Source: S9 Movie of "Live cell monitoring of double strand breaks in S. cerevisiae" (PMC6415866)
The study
The authors tag proteins that bind DNA double-strand breaks (DSBs) with fluorescent markers in living budding yeast, and use them to follow where the breaks are in the nucleus, how they behave over time, and what this depends on.

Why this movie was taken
It is one of a set of live recordings of strain VE290, which has normal RAD52 and carries HO endonuclease cut sites on three different chromosomes. Galactose switches on HO, which cuts all three sites; filming is 3 h after induction. Green is Ddc2-GFP, a DNA damage checkpoint protein that gathers at broken DNA and appears there as bright foci (the paper uses both eGFP and a monomeric form; the caption does not say which). Single panel, spinning disk confocal; z-slices 0.5 µm apart, probably shown as a maximum projection. The printed clock, read as min:s, runs from 00:00 to 04:50 over 30 frames, about 10 s apart. Scale bar 5 µm.

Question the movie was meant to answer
How do the number, position and brightness of Ddc2-GFP foci in a cell behave over several minutes?

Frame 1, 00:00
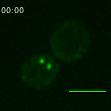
Ddc2, the yeast ATRIP, is reporting processed chromosome breaks in a budding yeast nucleus. HO endonuclease cuts its sites on three chromosomes; nucleases then chew back the 5′ strands, RPA coats the exposed single-stranded DNA, and Ddc2 brings in its partner kinase Mec1 (ATR). From other work, Mec1 signalling through Rad53 holds cells before anaphase, and many Ddc2 molecules loading onto long resected tracts make a visible focus. Rad52, normal here, can also act on these ends. The movie asks whether breaks on separate chromosomes stay apart, move or gather over minutes.

Three hours after induction, one cell has concentrated Ddc2-GFP into two bright foci about 1.2 µm apart, with only faint signal elsewhere, so at least two sites have probably been resected and are engaging the checkpoint. Three cuts but two foci could mean that two breaks share a focus, that they overlap in projection, or that one site is uncut or not yet resected. Both foci sit on the side facing the adjoining round cell, which has none. The pair may be a large-budded cell arrested in G2/M, with its single nucleus near the neck, but no nuclear or neck marker confirms this.

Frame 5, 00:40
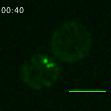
Ddc2 at the focus nearer the neighbouring cell now resolves into two parts, so this cell shows three Ddc2 accumulations, matching the three HO sites. That focus lengthens by 00:10, looks double by 00:20 and ends as two linked lobes about 0.5 µm apart. This supports the earlier idea that two breaks shared a focus or overlapped in projection, and weakens the idea that one site was uncut or unresected. It does not prove one break per spot: the lobes could be two ends of one break or cut sister chromatids, and a single focus moving during the z-stack could also look double.

The other focus stays compact and similarly bright while moving about 0.5 µm, so that its nearest neighbour is now about 0.8 µm away. The cells barely shift, so the damaged chromatin, or the whole nucleus, is probably moving within the cell. Changes this quick fit rearrangement of existing breaks better than new cutting and resection, which usually take many minutes.

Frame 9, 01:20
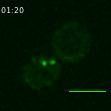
The cell is back to two main Ddc2 accumulations, so the three-spot state was short-lived. In the pair near the neighbouring cell, the inner part dims by 00:50, is only a tail on its brighter partner at 01:00, reappears as a faint separate speck at 01:10, and is no longer resolved at 01:20. Ddc2 probably has not left that break: from other work, resected DNA persists for hours when repair is slow. More likely the damaged site has moved close to another focus, perhaps the now elongated outer one, or lies above or below it in projection. Ddc2 unloading remains possible.

The two main foci stay about 1.0–1.2 µm apart while the line joining them turns by roughly 40°. That could be the nucleus turning as a unit, or each broken chromosome wandering within limits. These breaks have not gathered into one centre, and the count at any instant probably underestimates the sites engaged. The neighbouring cell body still has no focus.

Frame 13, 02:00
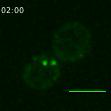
Ddc2 stays concentrated at two separate damage sites, which jiggle around each other without merging. Their spacing holds at about 1.2 µm, widening only to about 1.3 µm at 01:50. Until then the inner focus drifts deeper into the cell while the outer one stays near the neighbouring cell, tilting the line between them by almost 20°. Within the next 10 s the inner focus moves back about 0.3 µm and the tilt is lost. This reversal weakens the idea of a steady nuclear turn. Back-and-forth rocking of the nucleus or confined chromatin motion fits better, and two foci alone cannot separate these.

The third accumulation does not reappear. The outer focus is compact from 01:30 to 01:50 and slightly broad again at 02:00, so it could hold two breaks closer together than the microscope resolves, but that is a guess. Both foci remain bright, so checkpoint protein stays loaded, with no visible sign of repair finishing on this timescale.

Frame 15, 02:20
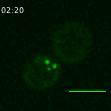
Ddc2 marks three separate damage sites again, so the third break was probably hidden beside or in line with the outer focus rather than cleared of checkpoint protein. By 02:10 a dimmer spot resolves about 0.5 µm from the broad outer focus, and by 02:20 it stands about 0.9 µm from it and about 1 µm from the inner focus. Emergence within 10–20 s, at an already broadened focus, weakens the idea of Ddc2 unloading. The spot's dimness could mean less resected DNA or a different depth.

Three landmarks now help with the question of motion. If identities are followed correctly across the 10 s gap, all three sites swing the same way around each other from 02:10 to 02:20, by roughly 35–60°. Shared turning favours movement of the whole nucleus, though its direction reverses that of the previous 10 s, so rocking remains likelier than steady rotation. Their spacings also change, so the breaks probably move relative to one another too, or the nucleus tilts in depth.

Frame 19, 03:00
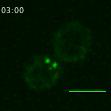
The cell now keeps Ddc2 in three separate spots in every frame, which probably mark three breaks staying apart rather than gathering into one centre. The third focus comes within about 0.6 µm of the outer one at 02:30 but remains distinguishable, then lies 0.65–0.75 µm away. Its continued dimness suggests that this site carries less Ddc2, perhaps because it has less resected DNA. If the movie is a maximum projection covering the whole nucleus, depth alone is a weaker explanation, though not excluded.

All three sites swing together from 02:20 to 02:30, by roughly 15–35°, and swing partly back between 02:50 and 03:00. This strengthens the case for nuclear rocking. It is not a rigid turn, however: the two bright foci spread from about 1.15 to 1.4 µm, then return to about 1.1 µm by 02:50, mainly because the inner focus moves almost 0.4 µm in the last 10 s. Each broken chromosome probably also moves within limits, although tilting in depth could contribute.

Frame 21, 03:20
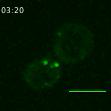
Ddc2 stays at three sites, but now the breaks move partly independently, which tempers the case for whole-nucleus rocking. By 03:10 the two bright foci spread from about 1.15 to 1.4 µm, and the third spot blurs into the side of the outer one. The inner focus dims by about a quarter in that frame while the outer one brightens, which fits a change of depth and the overlap with the third site better than Ddc2 loss from one break; the inner focus has partly recovered by 03:20.

By then the inner focus has moved about 0.4 µm away from the neighbouring cell, while the outer and third sites move about 0.3 µm toward it together. The line between the bright foci swings back by almost 30°, whereas the line joining the outer and third sites, about 0.6 µm apart, hardly turns. The bright foci end about 1.55 µm apart, the widest yet. Confined motion of each broken chromosome probably adds to nuclear rocking, though tilting in depth could contribute. The neighbouring cell shows a weak spot at its rim by 03:20; it is much fainter than the foci, and one such frame is not evidence of a break.

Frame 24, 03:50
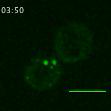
Ddc2 remains loaded on two well-separated breaks that keep moving within limits, but the third site is now harder to follow. The bright foci stay 1.5–1.55 µm apart until 03:40. By 03:50 the outer one has moved about 0.4 µm, partly toward the inner one and partly sideways, while the inner one shifts only about 0.15 µm. That closes the gap to about 1.15 µm and tilts their line by about 20°. Such unequal motion fits each broken chromosome wandering within its own territory, though nuclear tilting could contribute. The foci approach without merging, and the inner one regains the brightness it lost at 03:10.

A weak shoulder lies about 0.5 µm from the outer focus at 03:30, nothing is resolved there at 03:40, and a dim spot lies about 0.75 µm away at 03:50. A different speck, 1.0–1.2 µm off toward the cell edge at 03:30 and 03:40, may be unrelated.

Similar weak specks come and go at both cells' edges, so the neighbour's spot, gone by 03:40, is probably not a break. At 03:30 such specks become as bright as the third spot, whereas between 02:20 and 02:50 nothing else outside the foci stood out as much. From here, one dim spot in one frame is weak evidence for the third break.

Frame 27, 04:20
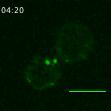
Ddc2 stays loaded on two separate breaks, which now move less, consistent with damaged chromatin wandering within limits rather than travelling in one direction. The inner focus shifts about 0.3 µm toward the outer one by 04:00, narrowing the gap to about 0.95 µm, the closest approach so far. The gap then reopens only to about 1.05 µm, and the line between them tilts by little more than 10°. Close approach again ends without merging.

A dim spot stays beside the outer focus, about 0.75 µm away at 04:00, when it is clearest. It lies about 0.55 µm away at 04:10 and is barely detectable by 04:20. Its recurrence here makes a real third site likelier than a random speck, though not certain. Fading within 20 s probably reflects movement in depth or a signal near the detection limit, although Ddc2 unloading remains possible.

The neighbouring cell shows only changing edge specks, not a lasting focus.

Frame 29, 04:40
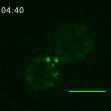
Ddc2 stays on two separate bright breaks, and the probable third site returns beside the outer focus, making Ddc2 unloading a less likely explanation for its fading at 04:20. The dim spot is distinct again at 04:30, about 0.7 µm from the outer focus, and is about 0.8 µm away at 04:40. Reappearing here within 10 s fits a persistent, weakly loaded break near the detection limit. A speck of similar brightness also appears at the side of this cell in the last frame, so the spot's repeated location supports a third break better than its intensity does.

The bright foci keep a 1.05–1.15 µm gap. Their line tilts by about 12°, mostly between 04:30 and 04:40, when the inner focus moves about 0.35 µm, the outer one much less, and the dim spot hardly at all. Such unequal motion fits confined wandering of each broken chromosome better than a rigid nuclear turn, although tilting in depth could contribute. The breaks still have not merged.

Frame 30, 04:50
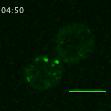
Ddc2 stays loaded on two bright breaks as they move apart again, ending the close-spaced spell. The inner focus moves about 0.3 µm away from the neighbouring cell and the outer one about 0.2 µm, widening the gap from about 1.1 to 1.5 µm, within its earlier range. Their line tilts by only about 4°, so this is mostly separation rather than turning, as expected if each broken chromosome wanders within limits, although nuclear tilting could contribute.

The probable third site hardly moves and lies about 0.65 µm from the outer focus, but it is fainter. Other specks in this cell are as bright, so its recurring position remains the best evidence for a break.

Over nearly five minutes, the two main foci have approached and separated repeatedly without lasting fusion, and neither has disappeared. Checkpoint protein therefore persists at damage sites that move within seconds, with no visible sign of completed repair. Small brightness changes do not establish Ddc2 loss.

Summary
HO cuts three chromosomes. From other work, resection then exposes single-stranded DNA, RPA coats it, and Ddc2 brings in Mec1 to signal damage (PMC3930518). Three hours after induction, one cell already holds Ddc2 in two bright foci, about 1.2 µm apart at 00:00, near the neighbouring cell. By 00:40 the outer focus resolves into two parts of similar brightness, and by 01:20 only two foci are distinguishable again. A dimmer third spot separates from the outer focus at 02:10, is clear through 03:00, then becomes intermittent until 04:50. It is probably a weakly loaded third break.

The bright foci repeatedly approach, to about 0.95 µm at the closest (04:00), and spread, to about 1.55 µm at the widest (03:20–03:30), without lasting fusion. Swings shared by all three sites between 02:10 and 02:30 suggest nuclear rocking, while unequal movements at 03:20 and 03:50 suggest that each break also moves within limits. Ddc2 stays loaded on both bright sites throughout, so completed repair is not visible. The neighbouring cell never shows a lasting focus.

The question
The movie answers this partly, for one cell. Number: two bright foci persist in every frame, while a probable third comes and goes (seen at 00:40, 02:20, 03:00 and 04:50; not resolved at 01:20, barely detectable at 04:20). Position: each bright focus moves up to about 0.4–0.5 µm in 10 s, yet stays within roughly 0.3–0.35 µm (r.m.s.) of its own mean position, so the motion is confined and the foci do not gather into one centre. In related single-break cells, a Ddc2-marked break has a confinement radius near 1 µm relative to the spindle pole (PMC12325611). Brightness: the main foci fluctuate without a lasting loss; the inner one drops by about a quarter at 03:10 and recovers by 03:50. The third matches its partner at 00:40 but is later usually about half as bright or less. Flattened z-slices, a weak third signal and the lack of a nuclear marker prevent a firm break count, a clean separation of nuclear from chromatin motion, and a measurement of Ddc2 exchange. Separation is not a rule for this strain: in another recording of it (S10), two foci become one elongated and then compact spot from about 05:10 to 08:00.

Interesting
1. The third site recurs about 0.5–0.9 µm from the outer focus and is dimmer after 00:40. It may be cut later or resected less, or often lie at another depth. I am moderately confident that it is real, since no speck elsewhere rivalled it between 02:20 and 02:50, but unsure why it is weak. Tagging each HO locus with operator arrays, with RPA imaging and single-locus resection assays, would test this.

2. The foci remain on the side facing the neighbour, which may reflect a G2/M-arrested nucleus held near the bud neck rather than breaks being directed there. This is plausible but unproven. Nuclear-envelope, spindle-pole and neck markers would test it, and would also separate nuclear rocking from break motion.

3. Weak specks at the cell edges become more noticeable from about 03:20. They could be autofluorescence, cytoplasmic Ddc2 or noise made more apparent by bleaching or display scaling; background noise rises only modestly, so noise alone is a weak explanation. My confidence that they have biological meaning is low. Untagged cells, uncut controls and raw, unscaled stacks would distinguish these.

